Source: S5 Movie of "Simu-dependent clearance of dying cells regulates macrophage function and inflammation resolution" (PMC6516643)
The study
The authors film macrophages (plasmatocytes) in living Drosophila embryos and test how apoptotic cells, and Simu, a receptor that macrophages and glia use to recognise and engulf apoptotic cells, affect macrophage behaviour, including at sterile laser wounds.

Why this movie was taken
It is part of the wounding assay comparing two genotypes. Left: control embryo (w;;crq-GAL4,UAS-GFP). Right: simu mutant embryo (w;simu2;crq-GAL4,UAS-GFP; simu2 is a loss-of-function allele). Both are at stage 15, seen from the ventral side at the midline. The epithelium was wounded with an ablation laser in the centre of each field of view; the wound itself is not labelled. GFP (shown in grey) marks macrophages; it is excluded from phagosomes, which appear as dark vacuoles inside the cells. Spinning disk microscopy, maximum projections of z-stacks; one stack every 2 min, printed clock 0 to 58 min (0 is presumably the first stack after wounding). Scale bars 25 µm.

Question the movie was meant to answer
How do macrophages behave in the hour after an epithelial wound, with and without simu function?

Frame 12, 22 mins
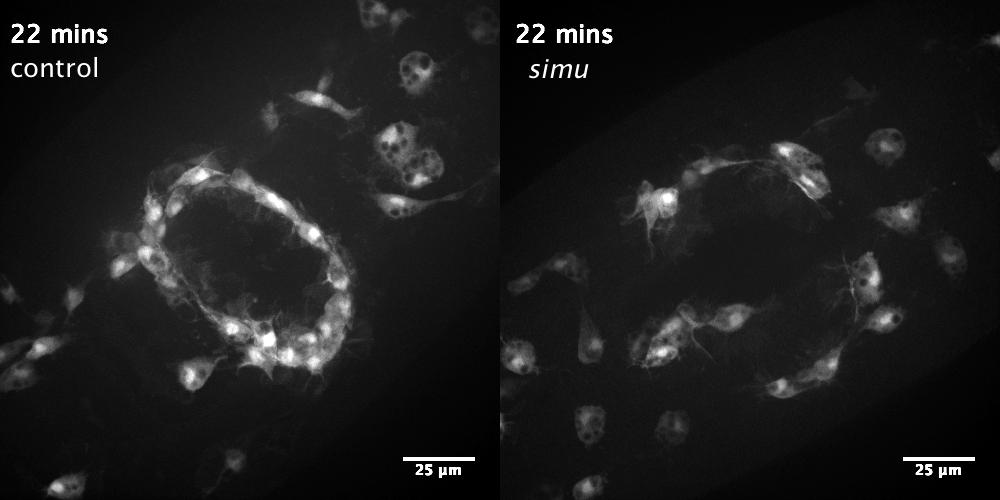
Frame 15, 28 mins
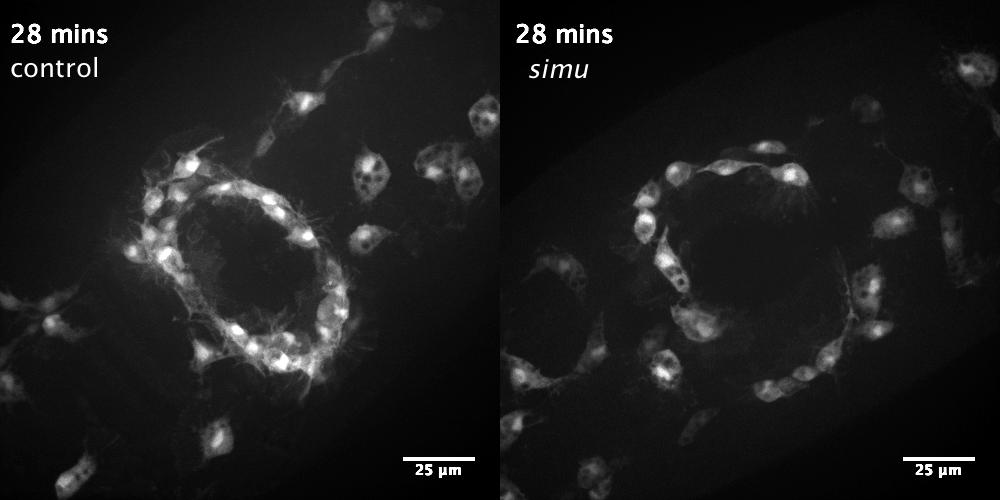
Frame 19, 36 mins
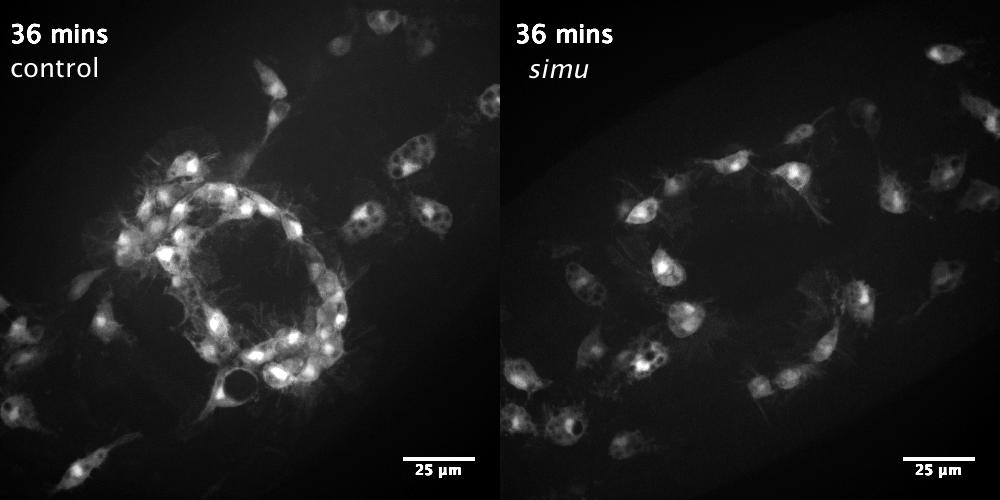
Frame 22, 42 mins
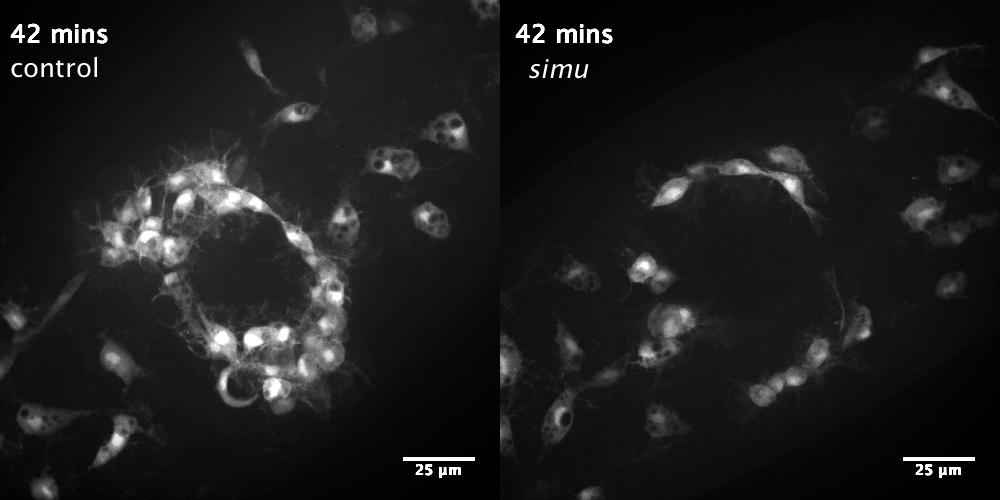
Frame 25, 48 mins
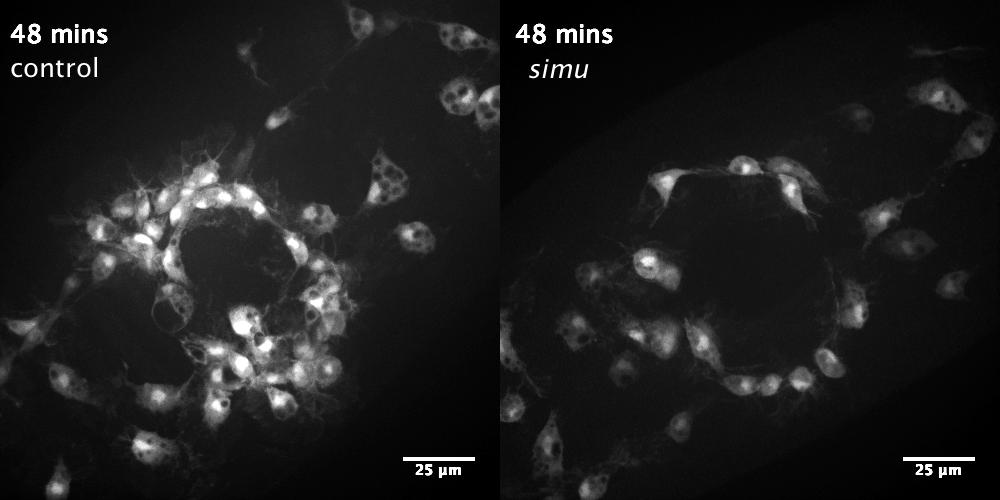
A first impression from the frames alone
A thin GFP rim outlines a large sphere before the macrophage that later wraps it has closed in. Seen: at 30 min a faint rim about 12 µm across lies against the cuff, while the macrophage approaching from below still has a separate body. By 32-34 min that cell joins the rim, and by 36 min it carries the thick part of it. Inference: a cuff cell may have started the wrap and the newcomer took it over or shared it, or the newcomer sent out an unusually thin cup well ahead of its body. Either would be a large-target strategy unlike uptake of small apoptotic corpses. A target passed between macrophages is not explained by the background.

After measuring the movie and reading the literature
Thin macrophage cup around a large round target
Beside a laser wound, in one case, a very thin macrophage rim surrounds a round, cell-sized object about 11-12 µm wide two minutes before an arriving macrophage becomes its main wrapper; the movie cannot show whether the object was handed over, shared, or taken in by a thin cup of one cell.

The test that would decide this finding, telling two neighbouring macrophages apart, cannot be run on one-colour projections taken every 2 min. What follows is one event with three comparable cups.

When a macrophage eats something nearly as large as itself, it must spread a thin cup of cytoplasm around it. The first reader saw such a rim before the cell that later carries it had arrived, and asked whether targets pass between macrophages.

The rim is real. At 30 min it outlines a circle about 11 µm wide, visible around 81% of its circumference and open on the lower right; 300 dim places in the same frame reach at most 61%, though they exclude places beside bright cells. The arriving macrophage's bright body is then about 4 µm outside the rim. By 34-36 min this cell is the thick part of a signet ring.

Who made the first rim is not settled. It is brightest on the cuff side, with no peak where the newcomer will attach, which favours a cuff cell touching first. Several measurements go the other way. A faint newcomer lamella spans the gap at 30 min, absent at 28 min and as bright as the lower rim. The cuff edge fits a circle at 20-22 min but not at 24-28 min. Cuff glow brightens the upper rim. Later, GFP from the cuff side overlies the ring, which suggests sharing or overlap more than a clean handover.

Counting the large thin-walled cups followed gives four in three control embryos: two here, one in S9 and one in S12. Two macrophages touch the target before one carries it in 2 of 4, by eye; S12's cup appears to involve one cell. Release by a first cell was seen in none. S7 and S13 were only sampled.

The paper uses this movie to count recruitment (Fig 4) and reports uptake of necrotic, phosphatidylserine-positive debris at wounds (Fig 9, S6 Fig). I found nothing on how one target is divided, but several figures remain unopened. Cups about 10 µm wide on killed epithelial cells, one or two per corpse, are published for this animal and stage (PMC7262594), and several macrophages clearing one corpse is too (PMC7612538).

My verdict: an accurate sighting of known large-cup behaviour, perhaps with two macrophages on one target (about 45%) or a thin cup of one cell (about 35%); relay is about 12% and untested.

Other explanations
(1) The newcomer alone sends a thin cup ahead of its body and the cuff side is overlap in projection: about 35%. For: the faint bridge at 30 min, absent at 28 min; the newcomer is the thick part soon after; cups about 10 µm across are published for control macrophages (PMC7262594); S12's cup appears to be made by one cell. Against: at 30 min the rim is dim towards the newcomer and bright away from it. (2) Handover, in which a cuff cell starts, lets go and the newcomer takes over: about 12%. For: the rim gradient and the cuff-side arcs in frames 14-15. Against: release seen in 0 of 4 cups, and cuff-side GFP comes back over the ring in frames 22-24, though that too could be overlap. (3) Rim and object at different depths, or a vesicle or bleb owned by neither cell: about 8%. For: maximum projection. Against: the ring stays put, fills round and becomes continuous with a macrophage. Noise or a repeated frame is unlikely.

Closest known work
Nearest, PMC7262594 (passages read; its videos not seen): stage 15 Drosophila macrophages envelop UV-killed, extruded epithelial cells 'in one or two large phagocytic cups' about 10 µm in diameter, some over 75 µm² in area, and engulf necrotic debris at laser wounds. Same: animal, stage, macrophages, cup size, wound setting. Left as new: only a possible change of the main wrapper between two macrophages on one target, which is not shown here; 'one or two cups' may already cover sharing. PMC7612538 (passages read): 'multiple macrophages were often required to clear a single, fragmenting apoptotic corpse'; differs in being developmental apoptosis with a fragmenting corpse. PMC10952863 (review, passages read): macrophages essentially compete for corpses; no passing of a target found. PMC6516643 is the source paper (passages read). PMC6113741 (abstract only): fat body cells and hemocytes collaborate at pupal wounds; different stage and mechanism.

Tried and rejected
A first circle-fitting script returned no output and was replaced. Circle fits to the cuff's lower edge were good at frames 10-12 and failed at 13-15, so a target held since 20 min is not claimed. A minimum-brightness path to find the rim's owner joins both cells: left rim 32 to the newcomer and 44 to the cuff, lower rim 32 and 33, so it does not decide. An automatic ring search gave at most 0.75 in the simu embryo and 1.68 in control, but it scores ordinary edges up to 1.18 (control frame 2), scored the rim at frame 16 only 0.45-0.49 and the left-edge ring 0.36-0.45; it failed as a detector, and this simu embryo has fewer cells at its wound, so no genotype claim is made. The S9 scale bar could not be reliably measured, so S9 sizes are not given in µm.

